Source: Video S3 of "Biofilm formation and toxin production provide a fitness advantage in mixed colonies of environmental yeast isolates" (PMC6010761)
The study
The authors grow Saccharomyces cerevisiae isolates as colonies on agar, alone or mixed. Some form biofilms (complex, wrinkled colonies), some form smooth colonies, and one secretes the killer toxin K2. They compare how the strains fare. Low dextrose induces biofilm formation; K2 is active only at acidic pH.

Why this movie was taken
The text cites the videos for mixed colonies of a biofilm strain and the K2 strain with active toxin, so the medium is probably low-pH, low-dextrose agar with methylene blue, which stains dead cells blue. Left panel: light image. Right panel: red fluorescence of the same colony, presumably mCherry in the biofilm strain; the toxin strain carries no fluorescent marker. Which biofilm strain (YJM311 or YJM224) is not stated. Toxin assays ran about 6–7 days at room temperature; frame interval and scale are not given.

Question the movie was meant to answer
How does the colony grow over time, and where in it are the fluorescent cells and the blue stain?

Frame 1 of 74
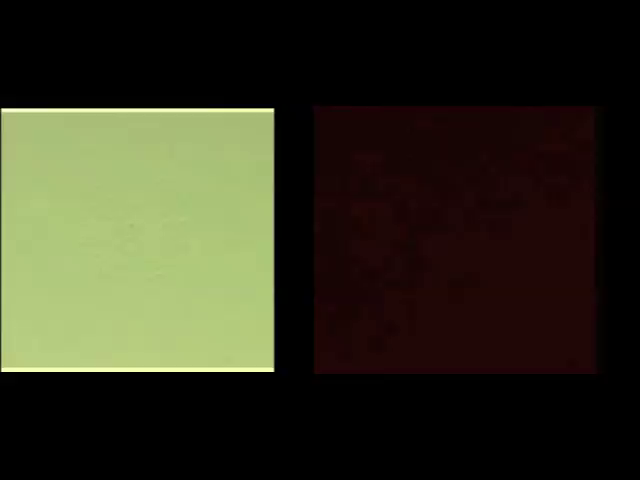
Two kinds of *S. cerevisiae* have probably just been seeded together on acidic, low-dextrose agar, and they are still too sparse to make a visible colony. In other work, scarce glucose relieves repression of FLO11, whose cell-wall adhesin makes cells stick to one another and to the agar, and sheets of such cells buckle into wrinkles as they grow. The competitor secretes K2, a toxin encoded by a viral double-stranded RNA. K2 binds β-1,6-glucan in a sensitive cell's wall and then makes its membrane leaky, while the producer is protected by its own immunity. Acidic medium keeps the toxin active.

The mixture tests whether clumped growth lets biofilm cells persist beside a killer. mCherry should report where biofilm cells accumulate, while methylene blue should mark dead cells, since living yeast reduce the dye to a colourless form. The toxin strain is unmarked, so dim regions could hold toxin cells, dead biofilm cells or few cells of any kind.

At present the agar is almost uniform, with only faint texture near the middle that may be the dried inoculum. mCherry shows no patch above background and no stained cells stand out, so neither strain's position nor any killing can be read yet.

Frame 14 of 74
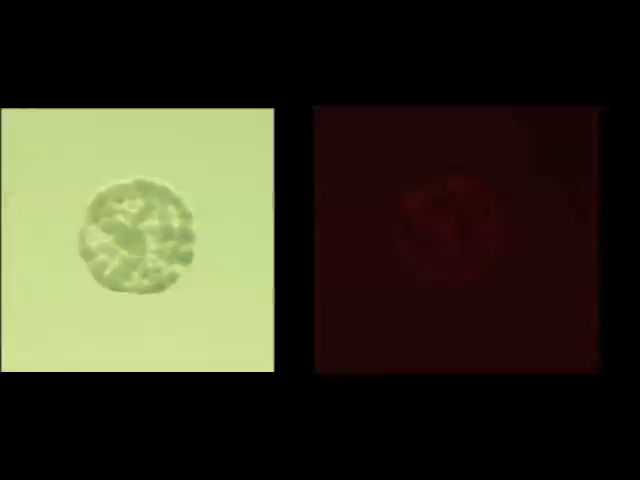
The founder cells have budded into many small microcolonies that are now merging into one colony. Fine grains appeared across a disc, thickened into separate clumps and then joined into a nearly continuous rim and a dense central mass, with thin or bare agar between. The disc barely widened, so growth so far has mostly filled the footprint of the inoculum, supporting the earlier reading of the faint texture as the dried drop. The rim may be dense because drying carried cells to the edge, or because edge cells have more nutrient to draw on.

This mottling is probably patchy founding and incomplete merging, not yet biofilm wrinkling. mCherry now rises faintly above background within the disc, strongest in the middle and along part of the upper edge, suggesting that biofilm cells are multiplying in patches. Weak areas cannot yet be assigned to toxin cells. No distinct methylene-blue staining stands out; the darker patches are more likely thicker growth, so killing is not evident.

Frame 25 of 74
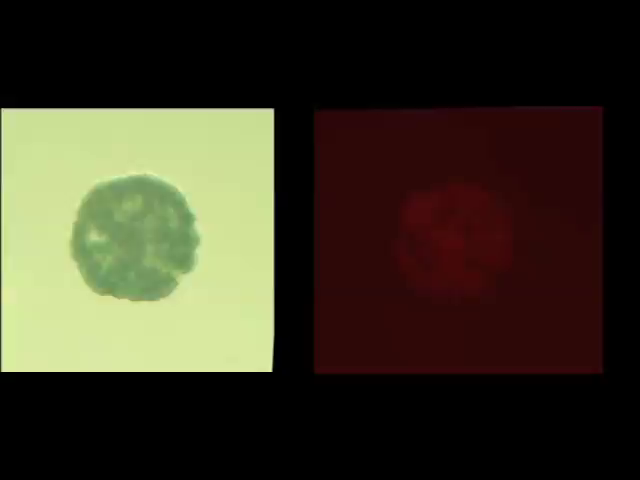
The budding cells have closed most of the gaps between microcolonies, turning the lacy disc into a nearly continuous mat. Only a few thin spots and a notch in the lower right margin remain. The edge has moved out by only about an eighth of the diameter, so growth still goes mainly into filling and thickening, probably as daughters push into bare agar that still holds nutrient.

The mat now looks bluish throughout, most densely toward the rim, a cast that first appeared in the previous image. The surrounding agar is about as bright as at frame 14, so changed exposure is an unlikely cause. Methylene blue in dead cells could explain it, and K2 killing is plausible where the strains are intermixed, but thicker growth holding more dye would also fit. A companion colony (movie s002) shows no such cast at a similar stage, although its strains and medium are not stated here. No sharp stained border marks a killing front.

mCherry has spread across most of the disc, strongest in the centre and upper left, weak over a thin spot near the top and missing from the notch. Part of the rise is background, but its pattern suggests that biofilm cells remain widespread. Wrinkles are not yet evident.

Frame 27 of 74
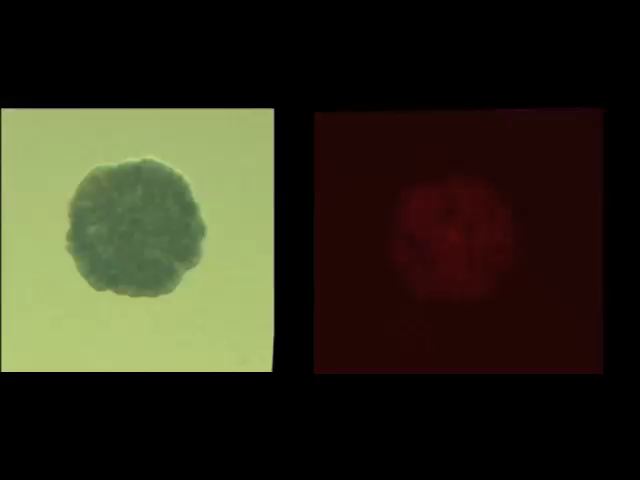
The cells have sealed the mat: the bare spot on the left and the thin patch near the top are now covered, and the notch is shallower and partly filled by a thin layer. Daughters probably pile into these gaps from all sides. The colony has also widened by somewhat under a tenth, with a more lobed margin, probably because neighbouring groups of edge cells advance at different rates. Each image is held for about four frames and this is simply the next one, so the step is one ordinary interval of growth rather than a sudden spurt.

mCherry stands out more clearly, mainly because the background fell, and remains mottled, brightest centrally and toward the upper left. Biofilm cells therefore persist widely. The newest margin seems dim, most of all beside the notch, perhaps because it is thin or richer in unmarked toxin cells.

The mat looks darker, but so does the agar, so this is not evidence of more death; no distinct methylene-blue killing zone appears. The fine texture is not yet clear wrinkling.

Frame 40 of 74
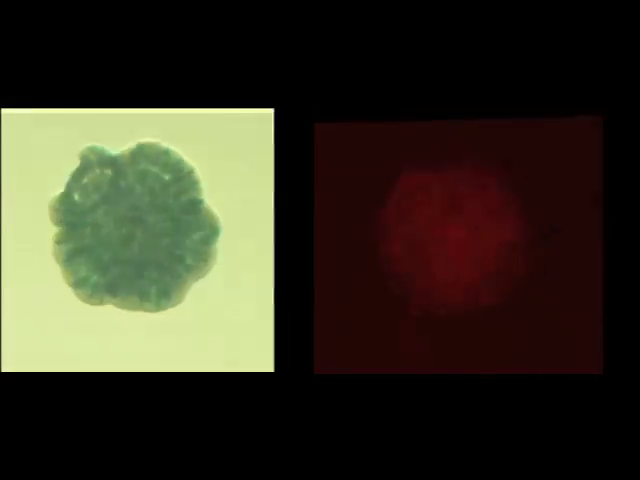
The colony has shifted from filling its footprint to spreading outward and beginning to buckle. It is about a fifth wider, and its edge bulges into unequal lobes. Radial creases now run inward from the rim, and a loop-shaped fold stands at the upper left, the first convincing wrinkling. Probably the cells adhere to one another and to the agar, so continued budding compresses the mat until it folds; FLO11-type adhesion would fit, but is not shown here.

Several lobes carry a pale, weakly stained fringe. Its cells may be young and able to reduce methylene blue, or the layer may simply be thin. mCherry has expanded and strengthened, most in the centre and just below it, but fades toward this fringe. Immune, unmarked toxin cells could therefore lead there, though thinness also fits. The interior remains bluish without a sharp killing zone, so biofilm cells appear to persist.

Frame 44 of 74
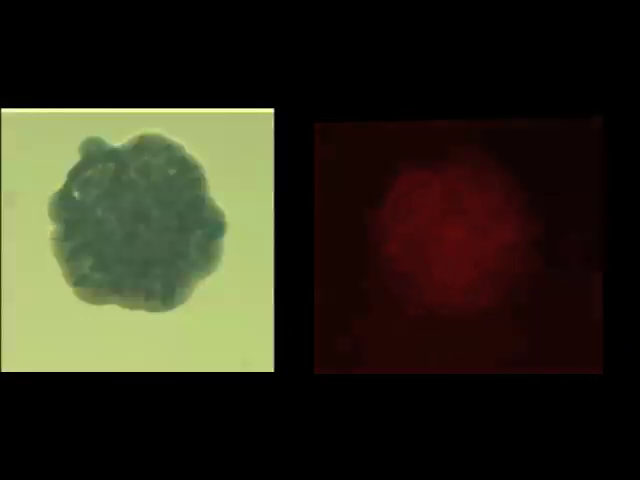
The colony keeps spreading, but unevenly. The upper lobes and the right flank have advanced, making it about a twentieth wider, while the lower and left margins have barely moved. The small lobe at the upper left now projects as a rounded knob. Each lobe is probably a local group of edge cells budding outward at its own rate, set by nutrient access, adhesion or strain make-up.

mCherry reaches a little farther out and now traces a faint arc near the loop-shaped fold. Biofilm cells may be piled up in that fold, which would fit them building the wrinkles, though a thicker layer of any mixture containing them would also glow more. Lower background exaggerates the gain.

The mat looks darker, but the agar darkened too, so more death cannot be inferred; the creases are also harder to see without having clearly flattened. A strongly stained patch persists at the right lobe's tip, possibly dead cells held there, but no killing front crosses the mCherry-bearing interior.

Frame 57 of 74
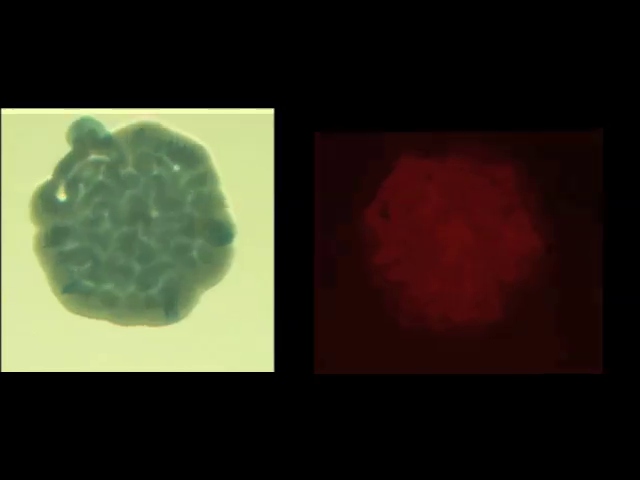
The colony now wrinkles across its whole interior while it keeps spreading. It is about a seventh wider, and pale lines join into a network around darker domains, starting near the upper-left loop and soon reaching the rest. Cells that stay stuck together while budding probably crowd the mat until it buckles, which fits biofilm behaviour. A brighter background sharpens the lines, but the new network is too extensive to be only that.

mCherry is stronger and reaches farther, so biofilm cells persist throughout the wrinkled area. A very bright spot at the end of the loop matches a small mCherry-dark spot, suggesting a thin place or opening with few cells.

The strains now appear to separate at the margin. The lower-right margin, where the founding notch still dents the outline, has become an mCherry-poor sector: its rim carries about a fifth of the interior signal, against about two fifths along the equally dense bottom rim. Thickness alone therefore explains it poorly. Immune toxin cells may have filled the gap and led outward there, though dead biofilm cells could also be dim. The enlarged upper-left knob shows little mCherry too.

Methylene blue stands out in the knob and in patches along the margin, most strongly at the right lobe, at or outside the mCherry edge. Death may be concentrated there, but a diffuse bluish cast covers the interior as well, so killing cannot be confined to the periphery. No stained front crosses the interior.

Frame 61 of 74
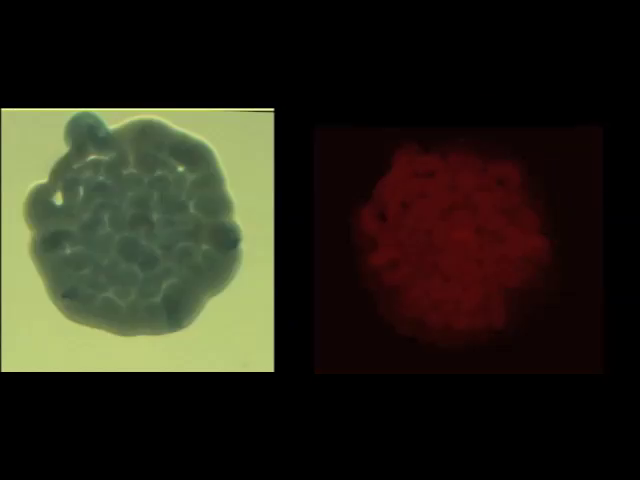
The colony keeps spreading while its wrinkles mature into a quilt of rounded mounds separated by pale grooves. It is about a fifteenth wider on nearly all sides, and the upper-left knob and the left lobe bulge farther out, so edge cells are still budding. Behind them, continued growth in an adhesive mat probably swells the domains.

mCherry persists across the interior and reaches slightly farther out, including into parts of the left margin, so biofilm cells have not been displaced there. More dark spots now break up the mCherry. Several match bright, thin-looking places by the folds in the upper half, as the first such spot did. That suggests thin spots or openings with few cells of either strain, rather than pockets of toxin cells, though a lower background sharpens them.

The mCherry-poor sector at the old notch persists, with a sharp step where the fluorescent mat ends. Its rim is as dense as the bottom rim but only about half as fluorescent, so few fluorescent cells have moved into it. Much of the knob also remains dim. Stained patches stay near the margin, notably at the right lobe's tip and where the lower-right step meets the bottom rim; the overall darkening includes the agar, so it does not show wider killing.

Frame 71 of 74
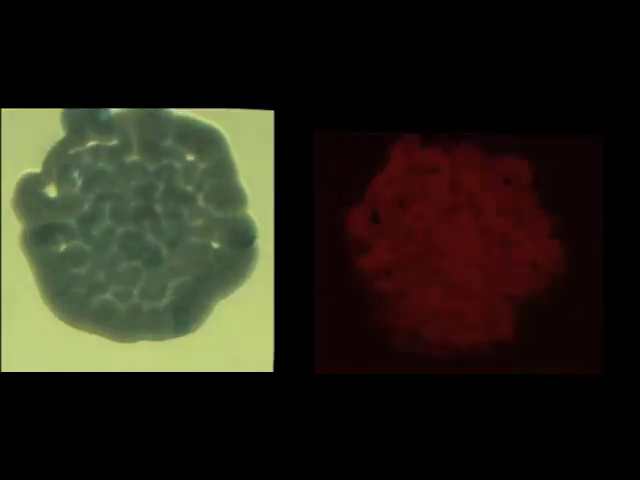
The colony is still spreading while its wrinkled mat folds more finely. It is about an eighth wider, and the left and right lobes have moved out, so cells near the margin are probably still budding. The upper-left knob now runs past the field edge and can no longer be measured. Inside, pale grooves have sharpened and lengthened, notably in the lower right, dividing the mat into more mounds. Continued growth among adhering cells probably drives this, though sharper focus may exaggerate it.

A small bright opening beside the right lobe has grown, and the left gap's mCherry-dark spot has enlarged. Thin places are probably stretching or tearing as neighbouring mounds swell.

mCherry has widened with the colony and still covers nearly three quarters of it, so biofilm cells are keeping pace rather than being displaced. It also now rises into the base of the knob, so that outgrowth is not purely toxin-strain growth. Its slight dimming cannot be read as death. The outermost rim stays dim, most of all along the lower right, where the rim is as dense as elsewhere but almost without mCherry. Methylene-blue patches persist in the knob, at the right lobe's tip and at the lower right margin, but the small lower-left patch is no longer distinct. No killing front has entered the interior.

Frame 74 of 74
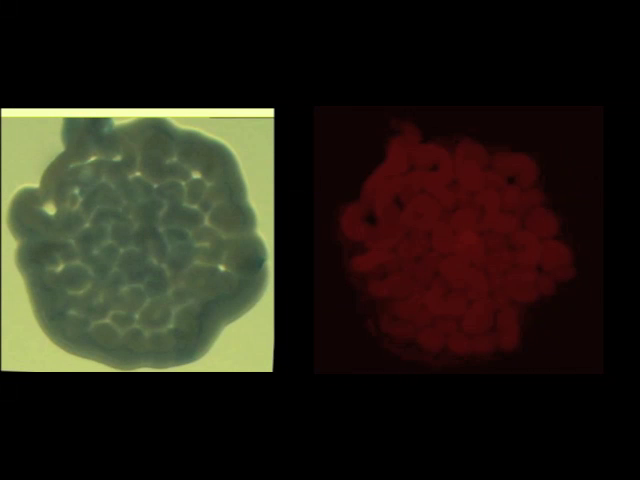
The colony is still expanding, about a twentieth wider, and its wrinkled interior now reads as packed, rounded mounds. mCherry follows the same architecture, with glowing mounds separated by dim grooves, which strengthens the link between biofilm cells and the folded mat. Sharper focus probably accounts for some of this definition, and dim grooves may simply hold fewer cells.

mCherry fills much of the left lobe and extends through the part of the upper-left knob that is visible; its tip is still cut off by the field edge. Along the lower right, mCherry still stops roughly where the mounds meet a smooth outer rim that is about as dense as the interior. Thinness explains this poorly; unmarked toxin cells are more likely, though dead biofilm cells remain possible. The dent left by the founding notch still lies in the middle of this sector, which supports an origin in that gap.

A dark, bluish band follows that boundary, where the separate stained patch is no longer distinct. Local killing at a contact zone could produce it, as could a step in thickness. Biofilm cells still hold about three quarters of the colony at the end. The most strongly stained patches lie at the periphery, but a diffuse bluish cast remains throughout, so death in the interior cannot be excluded.

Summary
Mixed *S. cerevisiae* grew from scattered cells into a folded colony that mCherry-bearing cells, presumably the biofilm strain, still occupied at the end. Real times are unknown, so these are frame numbers; each image is held for about four frames, so growth appears in steps. No colony was visible at frame 1. Microcolonies were merging by frame 14, and budding had nearly filled the original disc by frame 25.

Growth then turned outward, roughly doubling the width between frames 25 and 74. The first convincing folds appeared by frames 36–40. A network crossed the interior by frames 53–57 and became packed mounds by frames 61–74. Cells that adhere while budding probably compress the mat until it buckles; FLO11 makes colonies larger, more irregular and wrinkled in other work [PMC4263361], but was not tested here.

The other strain should secrete K2, which disrupts the plasma membrane of sensitive cells [PMC3515549]. If it was active here, it did not clear the mCherry population. Clumping may shelter inner cells, but resistance, few toxin producers or weak toxin would also explain persistence.

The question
The movie answers this partly. Growth is clear: filling of the disc (frames 14–27), then lobed expansion and wrinkling (36–74). mCherry is faint and patchy at frame 14, spans most of the mat by frame 25, then keeps pace with expansion, strongly marking about 70–75% of the colony area from frame 31 to 74. By frame 74 it follows the mounds. It enters the left lobe and, by frame 71, the base of the knob, but is weak in much of the outer rim, most clearly in a lower-right sector visible from frame 53.

A bluish cast appears across the mat by frames 19–25 and does not clearly deepen later. Distinct stained patches lie in the knob, at the right lobe's tip and near the lower margin (57–74), mostly at or outside the mCherry edge. Two companion movies show other outcomes: in s002 mCherry fills a wrinkled colony almost to its edge without this cast, and in s003 a smooth colony turns dark and bluish while mCherry shrinks to a faint marginal arc. The bluish cast and dim rim are therefore not features of every colony, but the companions' strains and media are not stated here, so they cannot serve as controls. Thickness and changing exposure prevent measuring death. Unmarked toxin cells cannot be located directly, so neither killing by K2 nor protection by biofilm is demonstrated.

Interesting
1. The lower-right rim is mCherry-poor though about as dense as the bottom rim (53–74), and by frame 74 borders folded, mCherry-rich mat along a bluish band. It is centred on the founding notch, whose dent can be followed in the outline from frame 23 to 74. Toxin cells may have entered that gap and expanded, killing neighbours at the contact. Confidence is fairly high for segregation and its place at the notch, low for which cells fill it and for killing. Tag the toxin strain, track both from seeding, and compare with a K2-cured strain.

2. Openings beside folds stay bright and mCherry-dark (49–74). The first widened several-fold between frames 44 and 57 and then changed little, while others opened later. They may be tears or channels between mounds. Confidence is fairly high that cells are sparse there, low on cause or function. Section the colony, follow tracer dye, and compare *flo11* mutants.

3. The knob stains strongly yet keeps enlarging (44–61), and its base glows by frame 71. Live cells may be advancing among dead ones, or thickness may deepen the stain. Confidence is high for growth, low for death. Sample the knob for viability counts, strain-specific plating and an independent death dye.

